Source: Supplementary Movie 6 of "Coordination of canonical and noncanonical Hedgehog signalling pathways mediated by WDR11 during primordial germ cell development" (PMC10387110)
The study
The authors examine what the gene Wdr11, linked to human Kallmann syndrome, does in mouse primordial germ cells (PGCs, the precursors of eggs and sperm) and in the body cells around them, and how this relates to Hedgehog signalling.

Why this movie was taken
It is one of a set in which normal PGCs are cultured on feeder layers of different genotypes. Cells from the genital ridges of E10.5 StellaGFP mouse embryos, with normal Wdr11, were plated on NIH3T3/Cas9 mouse fibroblasts in which Wdr11 was knocked out. Feeders were pre-treated with mitomycin C to stop them dividing. Green is GFP driven by the Stella promoter and marks the PGCs; feeder cells and other genital ridge cells carry no GFP. Grey appears to be a transmitted-light image. Single panel, confocal microscope, one frame every 15 min; the paper gives 10 h in the methods but 16 h of tracking in the figure legend, and the file has 63 frames. No clock or scale bar.

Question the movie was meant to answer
How do normal PGCs move and behave over time on a feeder layer lacking Wdr11?

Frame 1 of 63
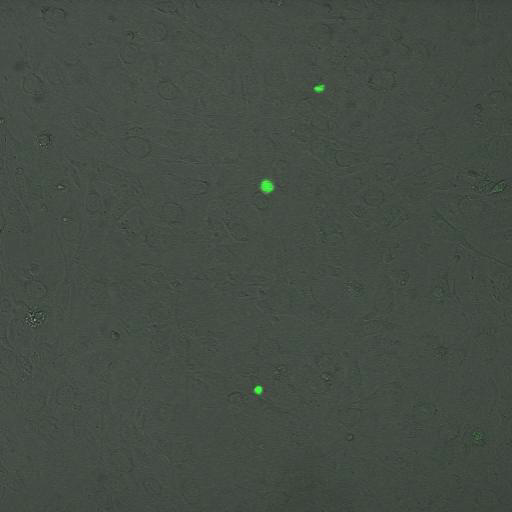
Three primordial germ cells (PGCs) sit scattered on a sheet of fibroblasts, each marked by Stella-driven GFP. In the E10.5 embryo, PGCs are finishing their migration from the hindgut through the mesentery into the genital ridges. They crawl individually by actomyosin-driven protrusion and contraction, relying on surrounding somatic cells for adhesion, for survival and motility factors such as KIT ligand (PMC3188585), and for guidance cues such as CXCL12. In fibroblasts from mutant mice, loss of Wdr11 shortens primary cilia and makes them rarer, and the gene modulates Hedgehog signalling (PMC5797970). Here the PGCs keep Wdr11 and only the fibroblasts lack it, so the culture asks whether the loss in the supporting cells alone changes germ cell behaviour. Mitomycin C stops the feeders dividing, so their growth should not crowd or displace the PGCs.

The feeders form a spread, apparently continuous layer; flat cell bodies and large oval nuclei show only faintly, through transmitted-light contrast and out of focus. The PGCs lie far apart, so direct contact between them is unlikely to matter yet. Two are compact and round, without obvious protrusions, one distinctly larger than the other; the third is small and irregularly elongated, which could mean early polarisation, but also partial attachment or damage. Roundness could reflect recent plating, weak adhesion or a pause, and one frame cannot show motility.

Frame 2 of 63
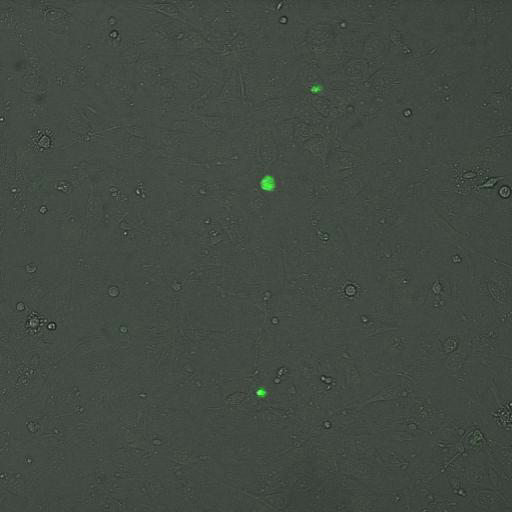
The PGCs stay essentially in place over these 15 minutes, each shifting by less than its own diameter. The three small shifts point in different directions, so stage drift alone does not explain them; local shape change, weak crawling or rocking on a loose attachment all could. The largest PGC loses its smooth round outline and becomes slightly angular, perhaps from cortical contraction or early protrusion. The small elongated one looks dimmer and more broken up, which keeps damage a possibility, but the focal plane has changed, so neither its GFP loss nor the larger cell's apparent growth is secure.

Many small, round GFP-negative cells and granular bodies are now sharp above the feeders. They are probably unattached genital ridge somatic cells, dying cells and debris, brought into focus or newly settled. Any such somatic cells should carry normal Wdr11, so the PGCs' surroundings are not purely mutant, as my first note implied.

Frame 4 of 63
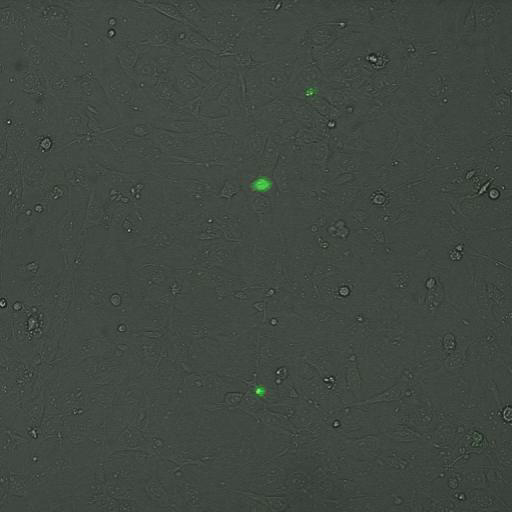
The largest PGC appears to be changing from a rounded to a polarised, better attached cell. Over 30 minutes it lengthens steadily into a lens shape with tapered ends, and its centre shifts along this axis by less than half a cell diameter. The steady, aligned change favours attachment and weak crawling over rocking. Actin-driven protrusion and actomyosin contraction probably underlie it, although no distinct leading edge can be resolved. Its slightly lower GFP brightness fits flattening but could also be focus.

The small upper PGC may be degenerating: its GFP continues to dim and resolves into separate puncta, as expected from fragmentation or from remnants inside another cell. This makes my early-polarisation idea less likely. Yet it shifts by about half its diameter, continuing the direction of its first small shift, so slow crawling by a stressed cell, or carriage by a host, must stay open. The lowest PGC remains compact and almost stationary, so these cells already differ on the same feeder. Unlabelled cells and clusters newly appear above the layer, probably still settling after plating.

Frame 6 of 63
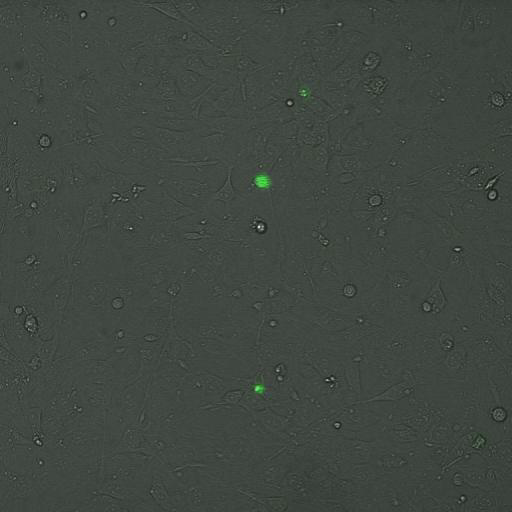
The largest PGC has given up its elongated shape without travelling: within 15 minutes the lens becomes a slightly upright oval, then a blunt, rounded cell, while its centre barely moves. This looks like short-lived cortical remodelling, with protrusions retracted or a weak attachment lost, so my earlier reading of steady polarisation and better attachment went too far. Its comb-like edge in the latest frame is probably a scanning effect, perhaps from movement during acquisition, and should not be read as protrusions.

The lowest PGC stays nearly in place but becomes less round. Fine processes reach away from its upper side, though they may belong to an unlabelled cell beneath it. The small upper PGC remains a cluster of dim puncta but moves another half diameter or so the same way. Three successive shifts in one direction look less like jitter and more like slow crawling, or remnants carried by another cell.

Meanwhile an unlabelled cell beside the largest PGC extends a long, thin process, and another farther away spreads into a triangle. The surrounding cells are therefore actively changing shape, although their identity, feeder or somatic, is uncertain.

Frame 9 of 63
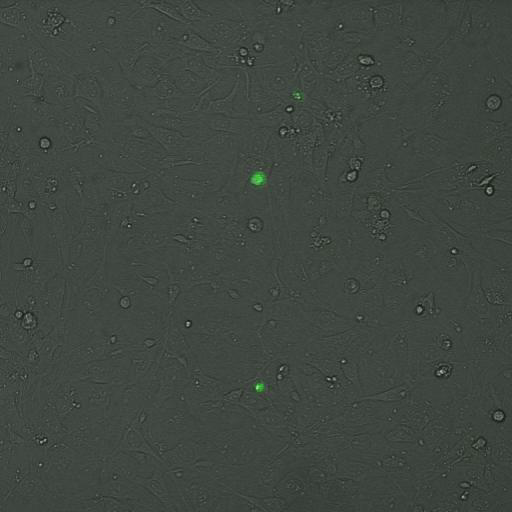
The upper PGC completes a slow, one-way move while the other two stay settled and the unlabelled cells around them turn over. In these 45 minutes it shifts by more than half its diameter, and since the start it has covered about two diameters in nearly one direction, too consistent for jitter. It keeps a few GFP puncta in a dim, rounded body and is not dimming clearly further, so a stressed but crawling cell remains possible alongside remnants inside a moving host. The largest PGC remains rounded and moves only about a third of its diameter, with no sustained elongation. The lowest PGC stays compact and in place, its fine processes hardly visible.

Several unlabelled cells become round or granular. To one side of the largest PGC, a flat oval body gives way within 15 minutes to a rounded pair. This could be blebbing during cell death or division of a somatic cell; mitomycin C makes feeder division unlikely. Granular clusters elsewhere resemble apoptotic fragmentation, probably of stressed feeders or somatic cells. My explanation that new bodies were mainly settling from above therefore looks incomplete.

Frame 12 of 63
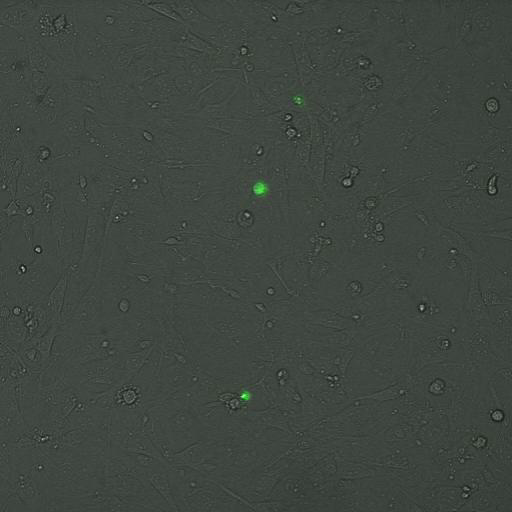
The two brighter PGCs now show net displacement, but probably by different routes. The largest PGC lengthens briefly, rounds up again and ends roughly three-quarters of its diameter closer to the lowest PGC; nearby unlabelled bodies stay put, so stage drift does not explain it. Its small steps run in one direction, which suggests slow crawling through repeated cortical extension and contraction and qualifies my description of it as settled. The lowest PGC barely moves for 30 minutes, then jumps sideways by more than its own diameter. As it does so, a knobbly, blebbing body appears between it and a flat oval cell that lay nearly three diameters away, and the PGC ends against both. The oval cell keeps its outline, so the body is probably a different, previously flat cell rounding up beneath. Traction from that contracting cell is the simplest explanation for the jump, though active crawling is possible. The upper PGC remains dim and punctate; its earlier course has bent and it shifts only about half a diameter.

Another unlabelled cell rounds up within a ring of blebs, as in apoptosis. However, a similarly blebbing cell elsewhere becomes smooth and briefly angular, so blebbing alone does not establish death; recovery or late swelling could both follow it.

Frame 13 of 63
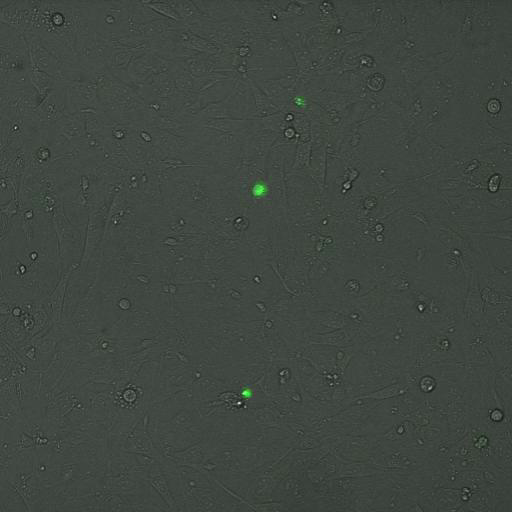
The PGCs largely hold their positions for these 15 minutes, while cell death or stress continues around them. The largest PGC stays rounded and its centre hardly moves, so its slow approach toward the lowest PGC has at least paused. The lowest PGC shifts by less than half its diameter, slightly away from the knobbly body. That body gives way to a flatter granular patch with small refractile fragments, lying along the flat oval cell, which is still there. This looks more like a dying cell breaking up than one that had merely contracted. The PGC's earlier jump therefore looks tied to a cell collapsing beside it, but whether it was pulled, pushed or released remains open.

Another irregular, blebbing cell becomes smooth and round, again compatible with either recovery or swelling before lysis. The dim upper PGC is otherwise little changed.

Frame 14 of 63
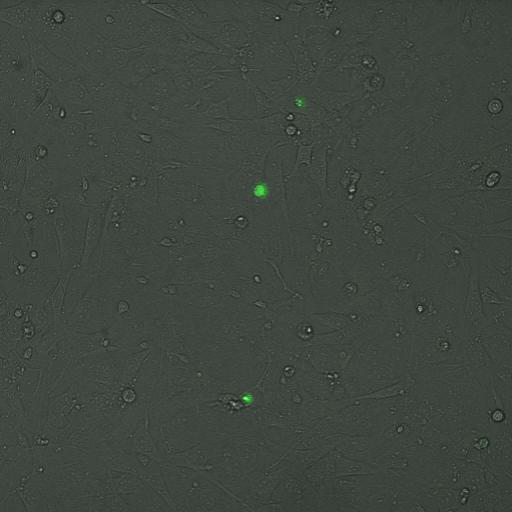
The brightest PGCs remain without sustained migration, and the lowest still lies against the cells beside it. The largest PGC stays round and shifts by only a small fraction of its diameter, so the pause in its approach continues. The lowest PGC moves about half a diameter, roughly at right angles to its earlier sideways jump, while the granular body beside it becomes more sharply contrasted and the flat oval cell stays in place. Their continued closeness fits a contact being remodelled, with pulling by either neighbour and weak PGC crawling both possible. The upper PGC hardly changes.

A large, round unlabelled cell disappears from one place and a similar one, with a refractile body, appears many PGC diameters away. If it is the same cell, loose drifting is likelier than crawling over so long a distance. Another cell loses its ring of blebs, but the focus has moved toward the feeders, so recovery is not established.

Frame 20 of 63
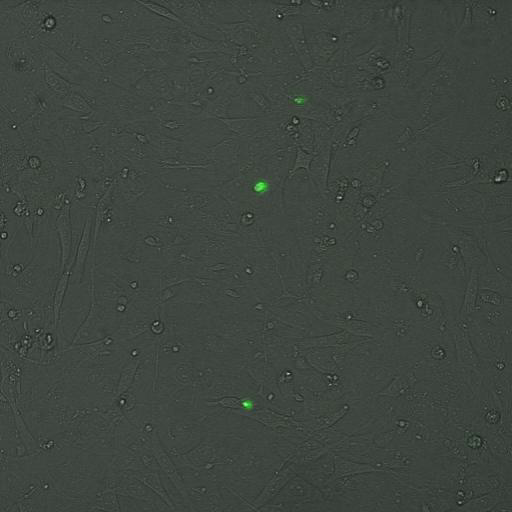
The PGCs remain anchored and keep remodelling their shape, without sustained migration over these 90 minutes. The largest stays round for about 45 minutes, then becomes angular and finally a tilted oval, probably through cortical contraction and weak protrusion. Its centre creeps by about a third of its diameter away from the lowest PGC, so its earlier approach did not persist as directed crawling.

The lowest PGC moves over half a diameter the other way, staying in contact with the flat cell beside it. The knobbly body there first swells into a smooth sphere with a refractile crescent and then disappears, leaving the flat cell, now a spindle with a long process, much as it was before. A dying cell that swelled and then lysed or came loose explains this better than respreading of the neighbour. The PGC's continued contact favours adhesion to the spindle-shaped cell.

The upper PGC's puncta shrink, then reappear as a brighter, elongated patch. This weakens my reading of progressive degeneration, although focus or remnants inside a moving host cell could explain it.

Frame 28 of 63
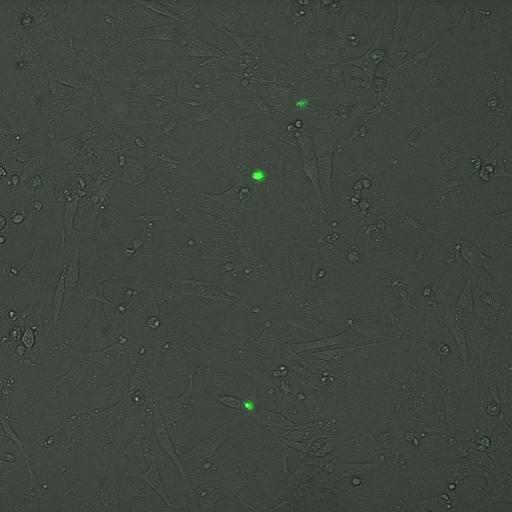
The largest PGC moves in a short burst, so "anchored" in my last note was too strong. It becomes rounder and hardly travels for over an hour, then shifts roughly two-thirds of its diameter toward the upper PGC within 30 minutes and nearly stops. Before this, a round unlabelled cell closes in until it almost touches the PGC, then moves little as the PGC steps away from it. Pushing, contact-triggered crawling or traction from the feeder beneath could explain the step. A flattened process now fans out beside the unlabelled cell, so an underlying cell may have carried or pulled it.

Nearby, a star-shaped unlabelled cell withdraws its side processes and elongates, showing active cytoskeletal remodelling. The lowest PGC makes a brief excursion: it slides nearly one diameter away from the tip of its spindle-shaped neighbour, opening a narrow gap, and within 45 minutes returns to it. A contact that gives and recovers fits an elastic tether or short-range adhesion better than a rigid hold. The upper PGC keeps its elongated GFP patch for two hours, further weakening progressive degeneration.

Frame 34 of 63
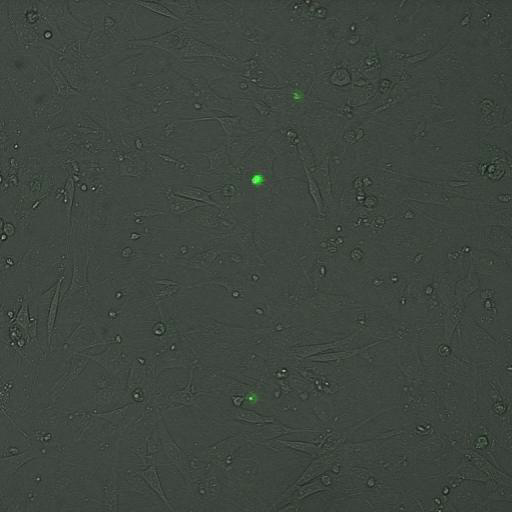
The lowest PGC loses most of its GFP brightness in the same 15 minutes that its neighbour collapses. For about 45 minutes the PGC stays bright at the tip of the spindle-shaped cell, with only passing fluctuations. Then the spindle cell contracts into a knobbly, later angular, body beside it, and the PGC's GFP falls by about half to one bright spot in a dim, rounded halo and stays there. The PGC also shifts by nearly a diameter. The timing suggests that the neighbour's retraction stressed, deformed or tilted the PGC; leakage through a damaged membrane, condensation in a dying cell, or lifting out of the focal plane could each dim it. The largest PGC stays bright, which argues against general bleaching.

The largest PGC stays rounded and creeps by only about a third of its diameter, back toward the lowest PGC, so its earlier burst was not directed migration. The unlabelled cell beside it withdraws over the first hour without dragging it, so the two are not firmly attached. The upper PGC shifts over half its diameter as its patch dims and breaks into puncta, making degeneration plausible again.

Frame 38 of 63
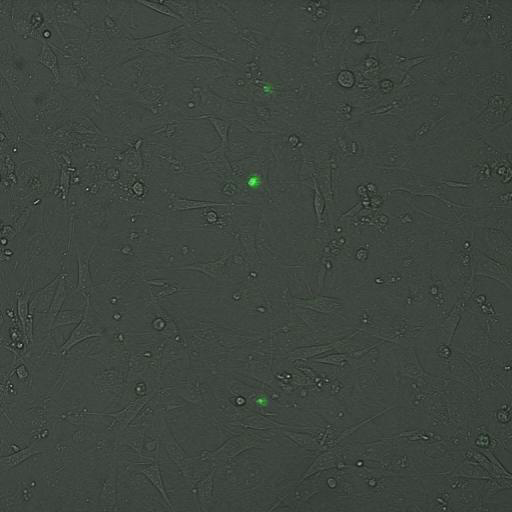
The upper PGC makes the clearest directional run so far, while the largest stays nearly still. Over the hour the upper cell travels almost three of its diameters, slowly for 30 minutes and then faster, all in roughly the same direction, while a large unlabelled cell nearby barely shifts. Active crawling now fits better than degeneration, although its GFP is still dim and punctate, so remnants carried inside a motile cell remain possible. The largest PGC creeps only about a third of its diameter.

The lowest PGC separates from its neighbour, mostly in the last 30 minutes, moving about one diameter away as the neighbour rounds into a compact body. Release of a weakened contact, perhaps with some crawling, could explain this. Its GFP spreads back into a larger patch, so my note that it was probably failing was premature.

Near the largest PGC, an unlabelled cell rounds up amid blebs, then becomes compact and smoother within 30 minutes. Apoptotic shrinkage is likely, but recovery remains possible.

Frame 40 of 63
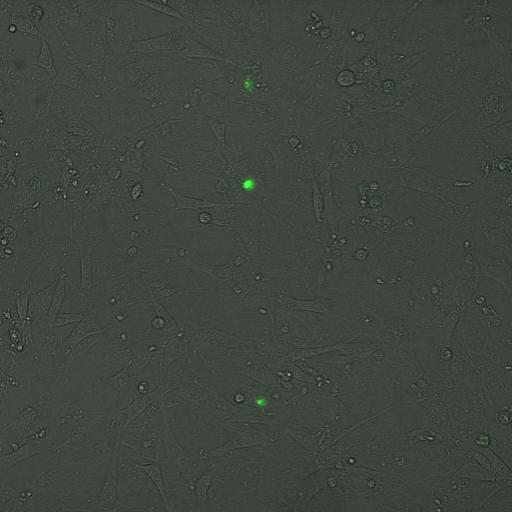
The upper PGC keeps travelling. It covers about two of its diameters in 30 minutes, most of that in the second half, and passes a small refractile body that barely shifts, while the large unlabelled cell nearby stays put. Drift or a current should have carried these along too. However, one small round unlabelled body just ahead of it also moves the same way, by about one PGC diameter, before the two touch. Active crawling is still likely, but both could be riding on one moving cell beneath. Its GFP stays punctate and stretches into a slightly larger patch, so remnants inside a motile host cell are still not excluded.

The largest PGC moves only about half a diameter, staying rounded. The blebbing cell I thought likely to be dying shifts a similar distance the same way, mainly in the last 15 minutes, as does a faint round cell closer by. Pull from the feeder beneath could therefore be carrying them together. The rounded cell stays intact, with a thin process beside it, so death is less certain.

The lowest PGC stays separated from its rounded neighbour without moving farther away, so its detachment did not start a run. Its GFP condenses into a compact spot, from rounding or focus.

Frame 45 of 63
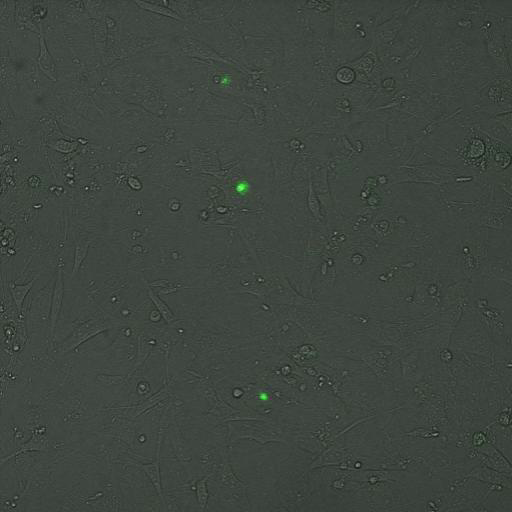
The upper PGC's run continues but slows. It covers about two of its diameters over 75 minutes along a nearly straight path, with most of the distance in the first 30 minutes. It catches up with the small round body ahead, and the two then move on together, nearly touching, while other debris stays put. The PGC could be crawling and pushing the body, or both could be carried by one motile cell beneath; its patchy GFP also still allows for a host carrying remnants. Slowing may reflect waning protrusive activity or the contact.

Beside the largest PGC, a flat, spread cell appears to collapse within 15 minutes into a knobbly cluster, which then separates into compact bodies, one moving away. Apoptotic fragmentation is likely, though somatic cell division is possible. The PGC barely moves during the collapse, which weakens my idea that feeder pull was carrying it; later it creeps over half a diameter, still rounded.

The lowest PGC and its rounded neighbour shift slightly together, so shared substrate movement could explain its small displacement. Its GFP disperses briefly, then becomes compact and bright again, arguing against steady failure.

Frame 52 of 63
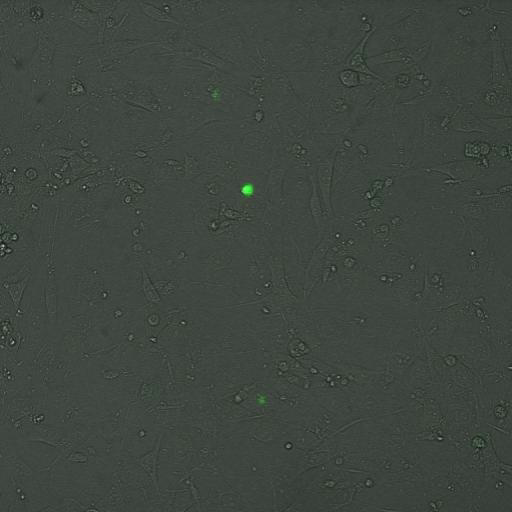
The upper PGC keeps travelling, but its run loses persistence. It creeps sideways for about 30 minutes, then its path bends toward the level of the largest PGC, adding roughly two diameters over the whole 105 minutes. The small round body that moved with it almost stops at the same time, and the PGC slides round its side, still close against it. Contact guidance could have contributed to the turn; so could the stalling of one cell carrying both.

The largest PGC moves only about half a diameter and becomes smoother and rounder, as expected when cortical tension exceeds adhesion and protrusion. The lowest PGC barely moves, but its GFP fades from a bright spot to dim puncta, to about a third of its brightness. The upper cell dims too while the largest stays bright, so general bleaching is unlikely; stress or a focus change could explain it, and the lowest cell's earlier recoveries argue against calling this death.

Beside the largest PGC, the collapsed cell's compact products give way to a process-bearing, then angular spread cell. This weakens my apoptotic reading and favours somatic division or respreading. Farther away, an unlabelled cell develops a branched shape beside a large round cell that becomes tapered.

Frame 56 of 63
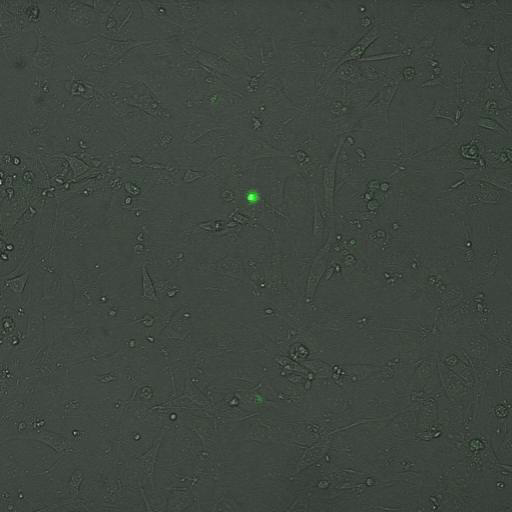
The largest PGC takes another short step, while the upper PGC's run has effectively stalled. The largest creeps little for 45 minutes, then moves about half its diameter within 15 minutes, mostly toward the lowest PGC and still rounded. A faint round cell beside it and the angular cell nearby shift partly in the same direction, so traction through the shared feeder layer could contribute alongside crawling.

The upper PGC ends only about half its small diameter away, and its GFP dims further. The lowest PGC stays near its compact neighbour with equally weak, punctate signal. Cell stress is plausible for both, but a focus change could account for some of the loss.

Next to the largest PGC, the remaining compact product spreads into a spindle beside the angular cell, further favouring division or respreading over apoptosis. Farther away, the large tapered cell flattens and becomes hard to distinguish, while its branched neighbour elongates. Attachment and spreading probably explain this, showing that the unlabelled cells remain mechanically active.

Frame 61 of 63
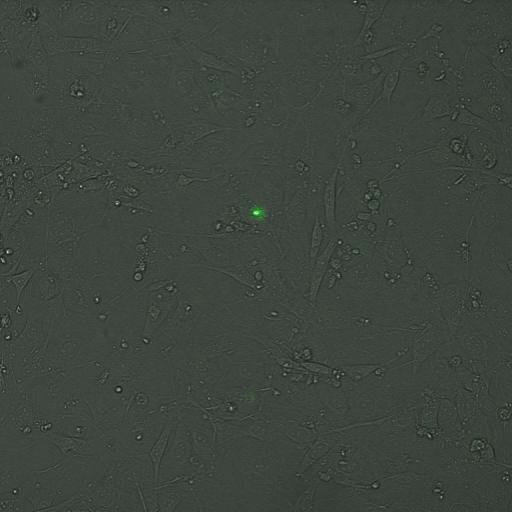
The largest PGC makes its biggest single step yet, and its GFP changes at the same moment. It stays almost still for an hour, then moves about one diameter toward the lowest PGC within 15 minutes as its signal shrinks to a bright spot in an uneven halo, at about half its former brightness. Nearby clusters hold their place, so stage drift does not explain the step. Contraction and crawling, or loosening from the feeder, could. The whole field also comes into a sharper plane in this frame, so a focus change probably contributes to the dimming, though early damage is possible; the lowest PGC recovered from a similar state.

Beside it, the angular and spindle cells retract into a beaded cluster during the hour, so my preference for division or respreading over apoptosis was too firm. Farther off, another spindle-shaped unlabelled cell shortens, then collapses within 15 minutes into a line of granules and one round body, probably apoptosis.

The lowest PGC fades further while barely moving. The upper signal also weakens and now lies over a faint flat cell, which makes remnants inside a host cell more plausible.

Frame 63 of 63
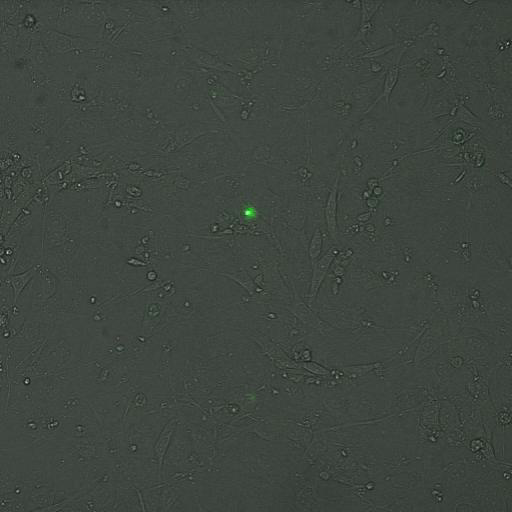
The largest PGC takes another short step and partly regains its signal, so the bright spot in my last note was more probably a shape or focus change than early damage. The spot in its halo lasts about 30 minutes; then the GFP fills out into a more rounded body, still dimmer than before and brightest on one side, as the cell shifts about half its diameter, mostly in the last 15 minutes. It moves toward the side where the beaded cluster lies, and no longer toward the lowest PGC. The cluster shifts a little the same way, so feeder traction may contribute alongside crawling.

The lowest PGC stays put as its weak GFP recovers slightly. The upper signal barely moves and sharpens into a punctum, so its run has not resumed.

The granules and round body left by the collapsed spindle cell scatter, further supporting apoptosis.

Overall, the two brighter PGCs move in brief, poorly directed steps, while the third, of uncertain integrity, makes one slow early move and one long run. Without control feeders in this movie, that pattern cannot be attributed to Wdr11 loss.

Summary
PGCs crawl by actomyosin-driven protrusion and contraction, and depend on surrounding cells for adhesion, survival factors and guidance. Here three PGCs with normal Wdr11 share a Wdr11-knockout feeder layer with unlabelled cells that may include normal somatic cells. Over about 15.5 h, the largest PGC mostly stays rounded, lengthening briefly (0.75, 2.25 and 4.25 h) and moving in short, reversing steps; it ends two to three diameters from its start. The lowest PGC jumps by more than a diameter at 2.75 h as a cell beside it collapses, then lies against a spindle-shaped neighbour; its GFP halves at 7.75 h as that neighbour contracts. It separates from it around 9 h and ends about one diameter from where it began. The upper one becomes punctate within the first hour while creeping about two diameters by 2 h, rests, runs in a fairly straight line between about 8 and 11 h, turns, and stalls by 13.75 h. Stella-GFP fades in the lowest and upper PGCs by the end; the largest stays bright until a partly reversed dip in the last 30 min. The unlabelled cells round up, spread, retract and sometimes fragment, so the PGCs' support keeps changing.

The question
The movie answers the question partly. It shows what three normal PGCs do on this feeder: two stay local, with brief, poorly directed steps (frames 1, 9, 28, 45 and 63; steps at frames 12, 28 and 61), and one signal travels far (frames 1 to 9 and 34 to 52), though it may be remnants inside a motile host cell. Two PGCs lose most of their GFP (frames 48 to 63), which could be poor survival, reporter silencing or focus. It does not show whether Wdr11 loss in the feeders causes any of this. In the companion movie on normal feeders (Supplementary Movie 3), two of three PGCs also stay mostly local, ending about two diameters from their start, and the third fades out near the end; none makes a long run. Neither local movement nor GFP loss is therefore peculiar to the knockout feeder, and three cells per movie cannot show a difference. That needs more cells and measured tracks. Somatic cells and feeder death add further uncertainty.

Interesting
First, the dim upper signal makes the only long run. A small round unlabelled body ahead of it moves the same way (frames 38 to 47) and stops with it, while other debris stays put. It could be a stressed but motile PGC pushing that body, or a phagocyte or feeder carrying both. Confidence is high in the displacement, low in its identity. Membrane and macrophage markers, a viability dye and z-stacks would separate these.

Second, the lowest PGC's GFP condenses in the same 15 min that its neighbour collapses (frames 31 to 32), recovers and later fades, while the largest stays bright. This could be reversible stress or deformation, Stella silencing, or death after neighbour contact is lost; focus may contribute. Confidence is moderate in the timing, low in the cause. A constitutive second reporter with a caspase sensor, plus added KIT ligand, would test it.

Third, PGCs sometimes move as neighbouring cells shift or collapse (the lowest at frame 12; the largest at frames 28, 40, 56 and 63), though not during one collapse (frames 40 to 41). Feeder traction may therefore carry PGCs in part. Confidence is low. Labelled feeders, traction-force imaging and local feeder ablation could separate carriage from crawling.

